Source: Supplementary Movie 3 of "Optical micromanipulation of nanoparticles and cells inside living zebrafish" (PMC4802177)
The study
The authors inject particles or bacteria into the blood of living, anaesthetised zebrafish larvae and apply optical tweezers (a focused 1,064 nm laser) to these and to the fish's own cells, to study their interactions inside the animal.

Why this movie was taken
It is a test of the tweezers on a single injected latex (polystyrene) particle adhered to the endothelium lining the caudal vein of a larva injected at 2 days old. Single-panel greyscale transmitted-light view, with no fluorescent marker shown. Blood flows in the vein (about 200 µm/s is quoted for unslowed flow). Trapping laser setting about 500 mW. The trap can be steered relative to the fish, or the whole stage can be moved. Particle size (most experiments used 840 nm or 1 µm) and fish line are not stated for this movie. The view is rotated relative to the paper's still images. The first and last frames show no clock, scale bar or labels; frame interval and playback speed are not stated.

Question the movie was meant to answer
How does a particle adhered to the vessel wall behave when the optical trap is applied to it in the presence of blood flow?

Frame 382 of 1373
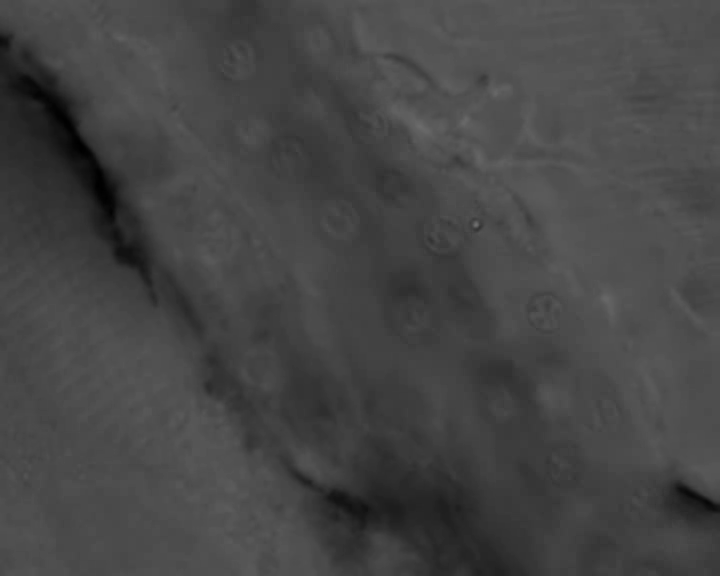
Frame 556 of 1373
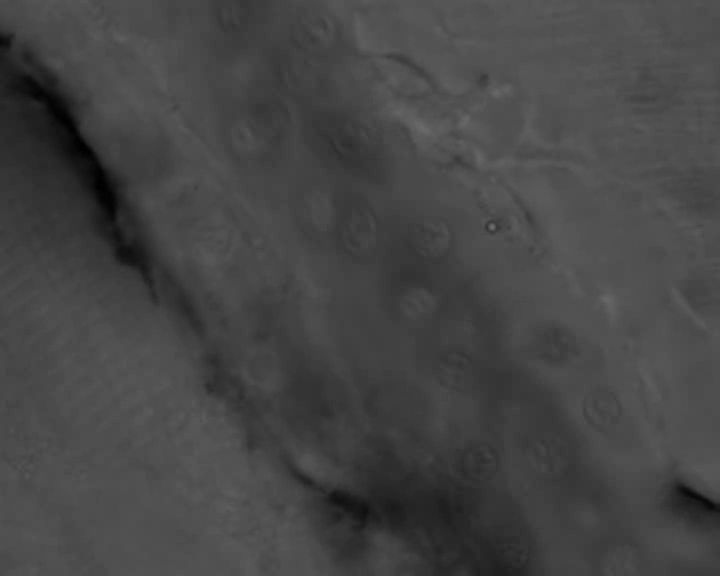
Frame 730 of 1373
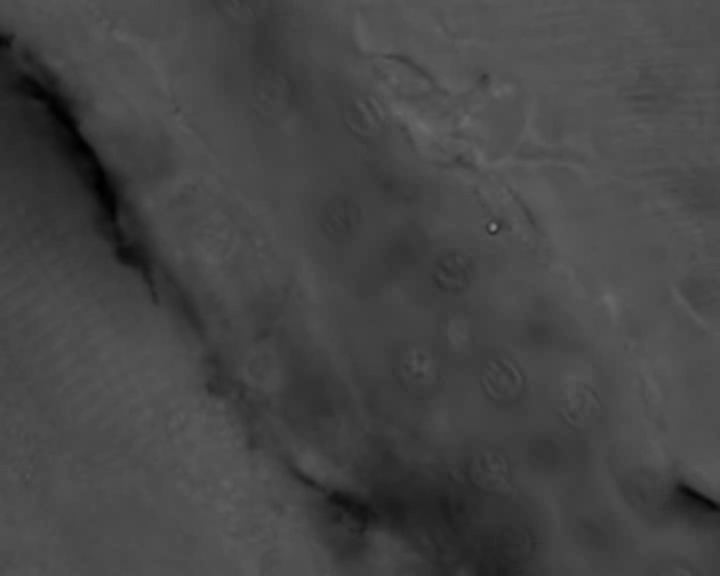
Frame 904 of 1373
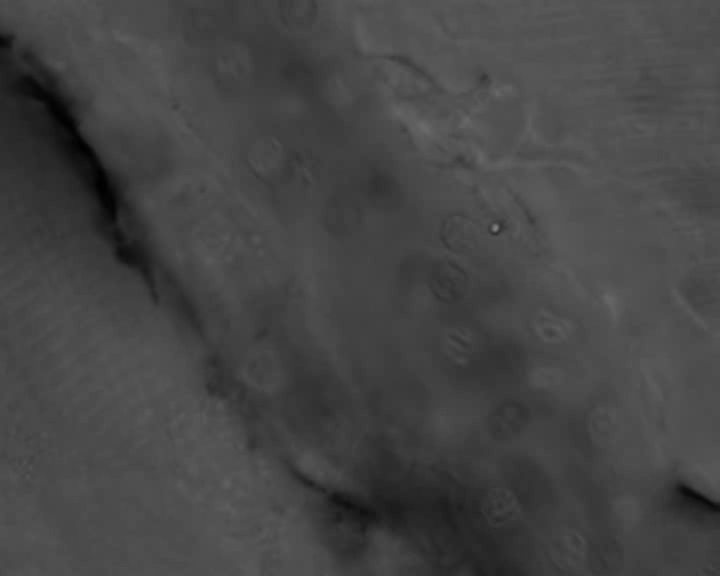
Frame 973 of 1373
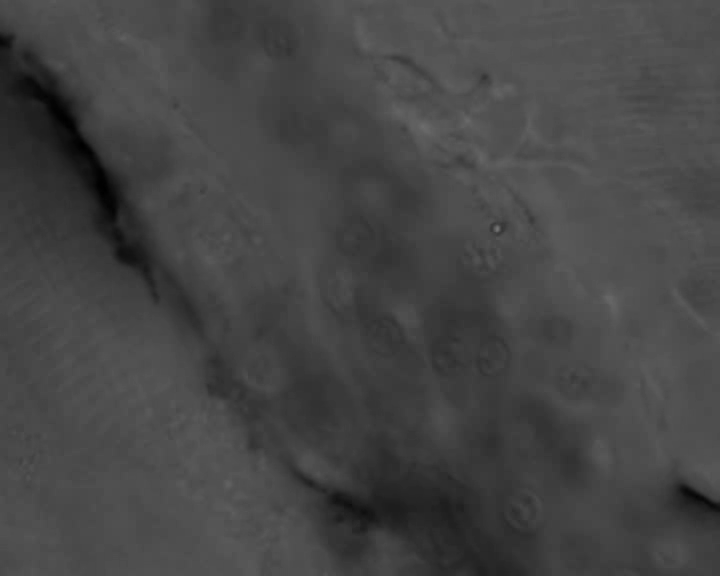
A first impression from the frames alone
Reversible excursions become smaller through the movie, as if the attachment stiffens. The notes record upstream or lumenward excursions of just under one diameter (peak near 271), about half a diameter (664, 691), about 40 per cent (790, with a similar one near 830) and about a quarter (988, 1060, 1125). None is reported afterward. If the tugs were comparable, the particle is becoming harder to move, which would fit adhesion strengthening or early engulfment by this scavenger endothelium. The fading bright centre over the later part would fit the same process. The force of each tug is unknown, and the first excursion precedes the big haul, so this is a trend to test and not a stiffness measurement.

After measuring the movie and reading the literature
Later tugs move the stuck particle less
After one microscopic bead sprang back to a fish's vein wall, three early tugs moved it about twice as far as six later ones, but the laser's position and force at each tug are unknown, so a stiffening attachment is not shown.

What cannot be tested comes first: no tug in this movie has a recorded trap position or force (0 of 9), so stiffness cannot be inferred from displacement.

A latex bead stuck to the caudal vein wall of one zebrafish larva is hauled upstream, springs back when an erythrocyte displaces it, and is then displaced again several times. The first reader saw the later displacements shrink and suggested strengthening adhesion.

The shrinkage is real in this bead after the recoil. Three early excursions measure 8.2, 6.9 and 6.5 px; six later ones measure 2.2-3.7 px. All three exceed all six. Before any tug, 0 of 59 control frames exceed 2 px, and a 2.9 px test shift is recovered through frame 1312. The pattern is nearer a step around frames 800-829 than a demonstrated steady trend. Excursions continue past 1140, and four before the haul show no decline.

The excursions do not share a common start or end. The bead's rest point moves about 5 px in tissue coordinates, with clear steps at 3 of 7 events and creep between others. Tug endpoints also move. Rest-point movement explains only 36-46% of the lost y amplitude; the remainder is endpoint movement, which either a moved trap or a stiffer attachment could produce. Rest y at events does not correlate significantly with time, and rest moved about 1 px back late without larger excursions. These results weaken a purely geometric account. I still prefer uncontrolled trap placement, at about 60%, because force was neither fixed nor recorded; this is inference.

The fading bright centre does not support engulfment. Contrast holds or rises while amplitude falls, and fades only after about frame 900. Tissue appearance changes alongside, and one objective serves imaging and trapping, so focus drift is plausible. However, tissue sharpness is nearly flat, and amplitude does not correlate significantly with contrast.

Fig. 1a, the only figure of this experiment, and the text read report the haul, recoil and presumed nanotube, but not the later tugs. The nearest other paper opened, PMC3556026, measures adhesion reinforcement with calibrated traps on fibronectin beads in culture. What remains new is a description of one bead. None of four other movies offered a comparable series in sampled frames.

Verdict: smaller late excursions are seen in one bead; their cause is untested. Equal, calibrated tugs with locked focus would decide it.

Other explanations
A. Adhesion strengthening or early engulfment (about 20%). For: amplitude and endpoint both fall. Against: force unknown; step-like; rest point still moving to about frame 1000; rest jitter has no consistent fall (y SD 0.48, 0.49, 0.42, 0.61, 0.34, 0.36, 0.39, tracking-limited). The bead's centre contrast holds or rises (about 44 at 600-699 to 54 at 850-899) while amplitude falls, and fades from about 900 when amplitude shows no clear trend. The fade therefore does not support this reading, nor does it exclude it.
B. Focus drift weakening the trap (about 35% as contributor, not exclusive). For: one objective images and traps (supplementary Fig. 3, viewed); tissue appearance changes with bead contrast after 840 (rho 0.94-0.96, but both are monotonic in time). Against: tissue sharpness nearly flat; amplitude drop precedes the fade; amplitude versus contrast not significant (rho 0.55, p=0.12).
C. Tissue drift or tracking error (under 5%): subtracted; 0 of 59 control frames.
D. Blood-cell collisions (about 10%): a cell is adjacent at the end of one event (700-703), but activity is not enriched across the 16 onsets and offsets examined.

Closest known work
PMC4802177 (source, opened): nearest; same bead, haul and tether-like recoil. Left as new: only the amplitudes of the later tugs and the rest-point shift in one bead.
PMC3556026 (opened, passages): calibrated traps on fibronectin beads on cultured fibroblasts; reinforcement over minutes at 4.5 µm but not 3 µm beads. Same theme of bead contact mechanics over time; differs in ligand, culture, bead size, known force, and measuring cell traction rather than external tugs.
PMC9665412 (opened, passages): stabilin-2-dependent nanoparticle uptake by caudal vein scavenger endothelium; no forces.
PMC8270983 (search listing only): loading rate drives reinforcement or softening.
Six searches found no in vivo repeated-tug series; titles and abstracts only.

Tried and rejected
Tissue drift as sole cause. Lost tracking as contrast fades: ruled out to frame 1312, not after 1320. Erythrocyte timing: no enrichment. Bead fading as support for engulfment: wrong timing. Rest-point movement as the sole cause: rejected by my own decomposition, 36-46% only. My first draft said more than half, based on selected events; that is withdrawn. Tissue sharpness as focus gauge: uninformative. Limits: one bead, every third frame so peaks may be undersampled, rest values depend on window by about 1 px, early/late split chosen after seeing the data.

